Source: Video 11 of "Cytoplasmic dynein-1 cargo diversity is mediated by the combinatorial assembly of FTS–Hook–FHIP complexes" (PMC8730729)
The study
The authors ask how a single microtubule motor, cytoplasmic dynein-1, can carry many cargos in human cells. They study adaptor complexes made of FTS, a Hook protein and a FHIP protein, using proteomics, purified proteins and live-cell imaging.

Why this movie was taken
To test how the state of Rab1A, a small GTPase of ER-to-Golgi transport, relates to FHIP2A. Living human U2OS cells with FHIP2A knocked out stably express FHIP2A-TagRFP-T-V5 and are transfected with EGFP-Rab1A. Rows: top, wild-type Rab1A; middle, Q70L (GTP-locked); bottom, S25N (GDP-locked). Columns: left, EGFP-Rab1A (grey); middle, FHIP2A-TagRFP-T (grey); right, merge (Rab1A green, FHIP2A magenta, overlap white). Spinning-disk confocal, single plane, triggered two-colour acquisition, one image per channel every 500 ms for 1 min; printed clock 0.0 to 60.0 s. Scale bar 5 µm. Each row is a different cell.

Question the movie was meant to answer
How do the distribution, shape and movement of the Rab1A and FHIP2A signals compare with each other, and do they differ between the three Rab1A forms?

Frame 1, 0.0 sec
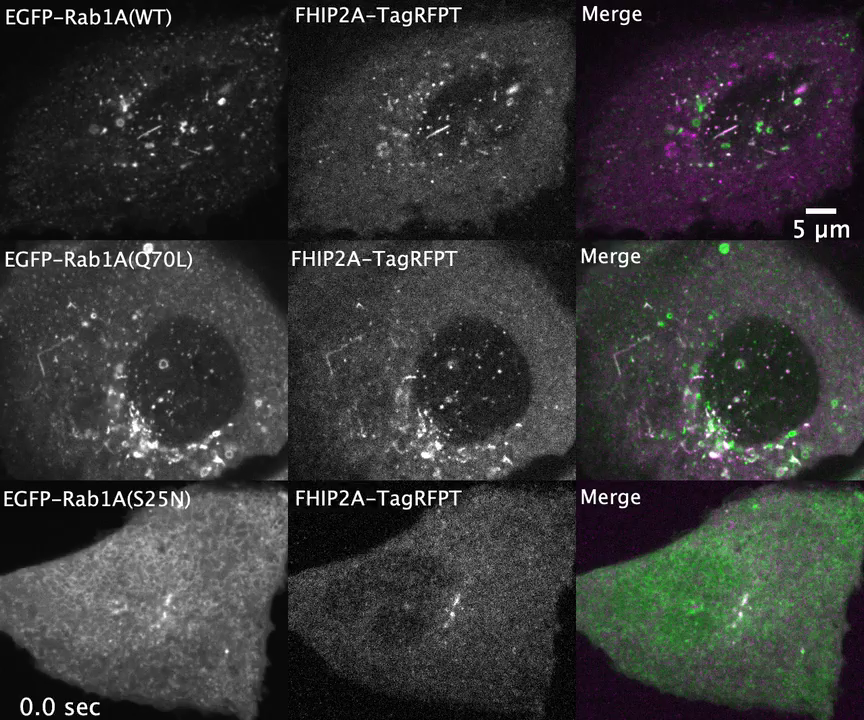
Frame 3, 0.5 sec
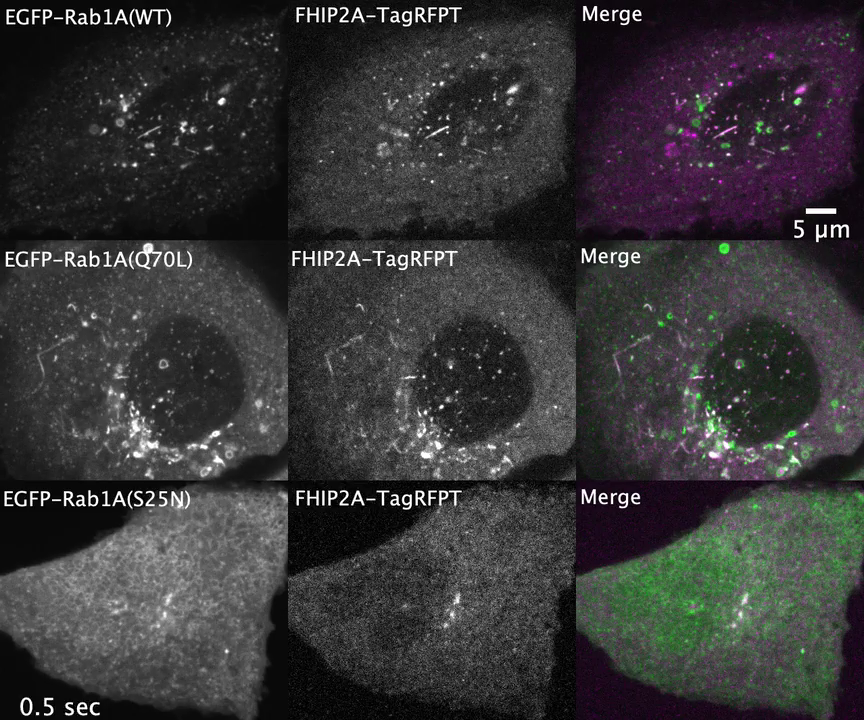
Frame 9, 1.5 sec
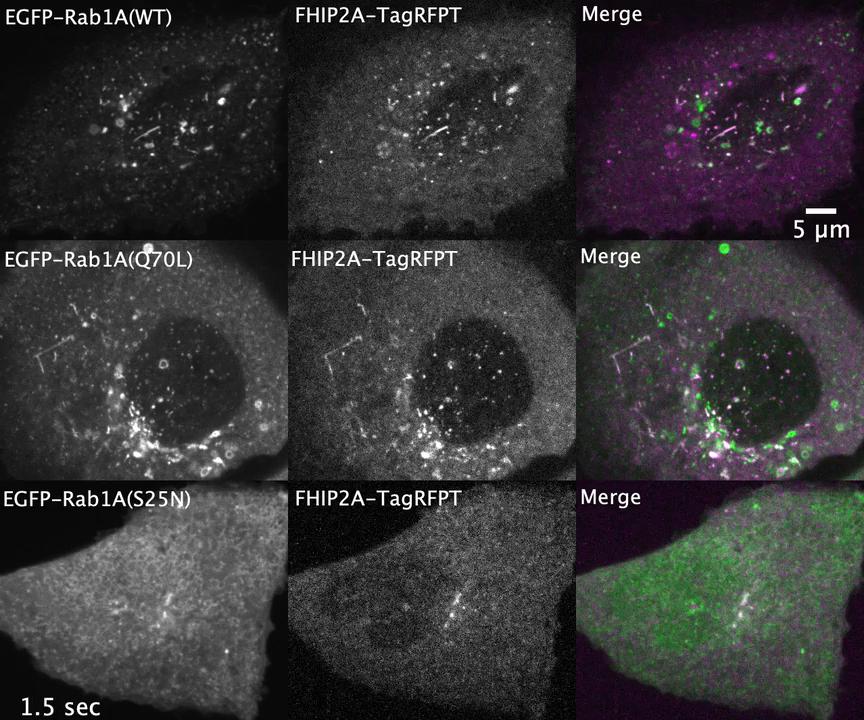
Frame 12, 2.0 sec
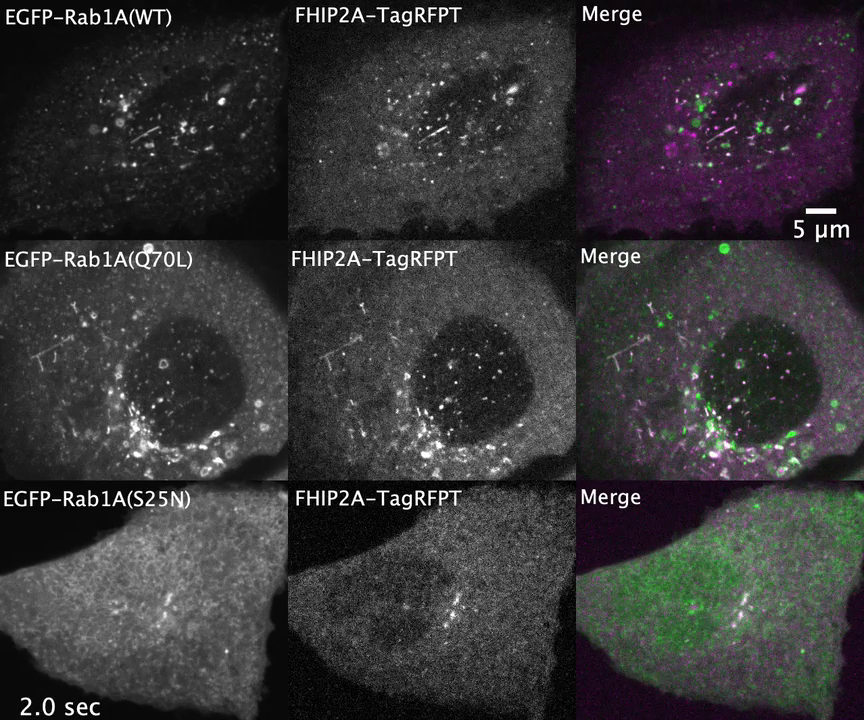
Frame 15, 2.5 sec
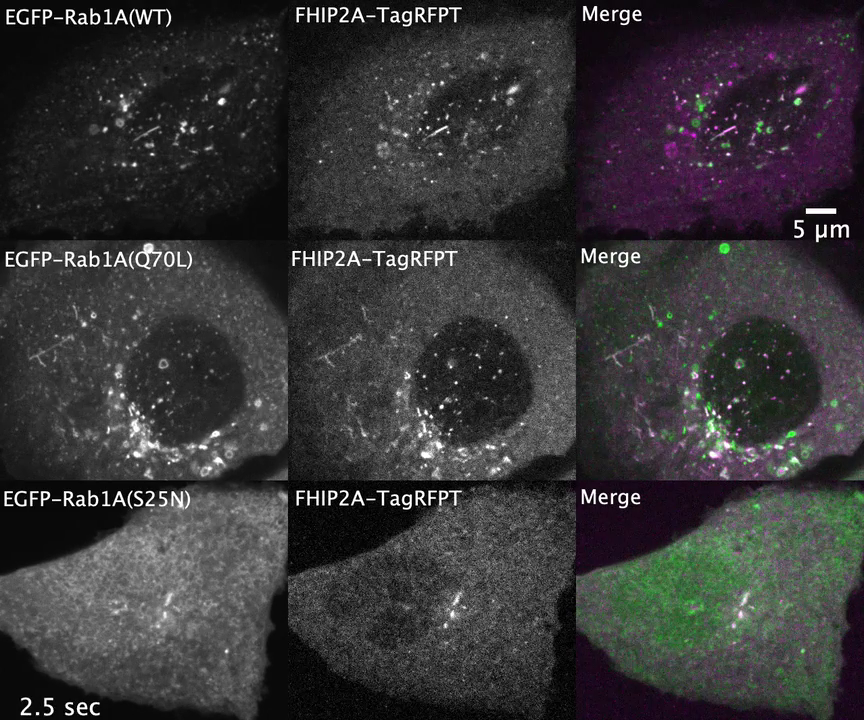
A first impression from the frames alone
With GTP-locked Rab1A, FHIP2A is on the tubules but weak on many round Rab1A bodies in the same cytoplasm. Seen: through the whole minute the thin tubules, arcs and rods appear in both channels. Several round or ring-like Rab1A bodies close to them, including a persistent ring between the outer tubule and the nucleus, stay almost Rab1A-only. Known: Q70L Rab1A is impaired in GTP hydrolysis, and the notes cite that Rab1A-GTP can recruit FHIP2A to vesicles, helped by an amphipathic helix. Inference: because these bodies carry the GTP-locked form, a difference in Rab1A nucleotide state is an unlikely explanation. Something else would then have to limit FHIP2A, such as lipid packing, curvature, a competing Rab1 effector or a missing co-receptor. That makes FHIP2A a possible coincidence detector that selects tubular pre-Golgi membrane over round membrane. Alternatively, the round bodies could be swollen compartments caused by overexpression.

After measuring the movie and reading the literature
Motor adaptor skips many round Rab1A bodies
In one cell carrying an always-on form of Rab1A, the motor adaptor FHIP2A matched Rab1A on nearly all measured thin tubules but was weak or absent on 14 of 19 round Rab1A bodies in the same cytoplasm, while many round spots over the nucleus did carry it and the cause is untested.

What was not tested comes first. The movie cannot show which nucleotide Rab1A holds on a given body, what the round bodies are, or whether many Q70L cells behave alike: there is one, without markers.

Rab1A is a membrane switch of the ER-to-Golgi route, and FHIP2A with Hook2 ties dynein to Rab1A tubules. If active Rab1A alone placed FHIP2A, a cell with GTP-locked Rab1A should carry it on every Rab1A membrane in similar proportion. In the cytoplasm of this cell it does not. Tubules have a FHIP2A/Rab1A ratio of 1.09 (median, n=10) and round bodies 0.05 (n=19); 14 of 19 round bodies but only 1 of 10 tubules fall below 0.2. The gap narrows with brightness matching (0.20, n=6). A ring and a dot near the outer tubule stay free of measurable FHIP2A for the whole minute, and the ring's rim adds no red. Registration and a bright green body with no red argue against an optical artefact.

Several measurements limit this. Four of 19 cytoplasmic round bodies are well loaded, and over the nucleus 14 of 26 round spots are. There, frame-level ratios are no higher on tubules than on round spots. The one nuclear-edge blob measured carries FHIP2A, possibly from a rod beside it. Elongation and movement predict loading weakly or not at all. So shape is not the rule.

Nor is it peculiar to Q70L. The wild-type cell shows a weaker form, 0.84 against 0.25, with 31 of 85 round objects below 0.2 and 23 above 0.6. Hook2, FHIP2A's partner, is richer on Rab1A tubules in Video 9 (0.55 against 0.22); Hook1 in Video 8 is not.

The paper reports tubule colocalization and counts moving tubules over 1 µm; its figures show the FHIP2A-poor bodies without comment. The nearest later paper finds that Rab1A-GTP recruits FHIP2A to giant vesicles if its amphipathic helix is present, so high curvature is probably not an absolute requirement. Vacuolar and tubular domains of the intermediate compartment are known. What remains new is the uneven FHIP2A loading of Rab1A-Q70L membranes within one cell.

My reading, as inference: Rab1A marks two membrane classes and something besides its nucleotide state decides which takes FHIP2A-Hook2 (55%). Overexpression or autophagic bodies are the main rival (25-30%). A marker experiment in many cells would decide.

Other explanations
1. The round bodies are overexpression products or autophagic/endolysosomal compartments. 25-30% as main cause. For: micron-scale and nearly immobile (NW ring and dot, net movement under 1 px); a red core inside one Rab1A ring, and red round bodies with little Rab1A in the WT cell; Rab1 has autophagy partners. Against: WT Rab1A and Hook2 data show related sorting, although Rab1A is overexpressed there too. Untested: no marker.

2. Curvature or lipid-packing sensing by the FHIP2A helix as sole cause. 10-15%. For: the helix is required for binding. Against: Rab1A-GTP on giant vesicles recruits FHIP2A; that these are nearly flat is my inference. FHIP2A-positive round spots are only weak evidence against, because small vesicles and end-on tubules are also curved. A graded preference remains possible.

3. GDP-bound Rab1A or EGFP aggregates on the bodies. 5-10%. Dark-centred rings look membrane-bound; solid blobs could be aggregates.

4. Optical or display artefact. <5% for the contrast. Registration within 0.1 px; a dot with green 72 has red 0.2; sorting survives brightness matching, with n=6. Cytosolic FHIP2A excluded from a lumen lowers ratios of large bodies somewhat, as in the NW ring centre.

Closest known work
Nearest: PMC12772502 (opened): FHIP2A binds Rab1A-GTP directly, only on membrane and with its amphipathic helix; giant vesicles suffice. Same: Rab1A-GTP plus membrane. Left as new: uneven FHIP2A on different Rab1A-Q70L membranes within one cell, which the passages read do not address.
PMC6182704 (opened; review): vacuolar and tubular intermediate-compartment domains, Rab1 preferring tubules, COPI the vacuoles. Same: sorting by domain. Differs: no FHIP2A or Q70L in the passages read.
PMC8730729 (source, opened): tubule colocalization and motile-tubule counts.
PMC7390636 (opened in part): COPII-uncoated Rab1-dependent carriers; no FHIP2A in the passages read.
PMC11996680 (search result only): FHF-KIF1C-dynein.

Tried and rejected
Strict shape rule: rejected. Elongation does not significantly predict red fraction in both-channel tracks (cytoplasm rho 0.21, p=0.06; nucleus 0.05; Golgi 0.14; WT 0.00), and over the nucleus 14/26 round objects are positive. Elongation in that test is affected by neighbours.
Movement as the sorter: red fraction against step size is rho 0.27 in cytoplasm, -0.28 over nucleus, -0.24 in Golgi, 0.14 in WT; inconsistent.
Q70L-specific effect: not supported, since the WT cell shows a weaker form.
Over-nuclear ring as a clear round positive: withdrawn.
First tracking script gave no output and was rerun.

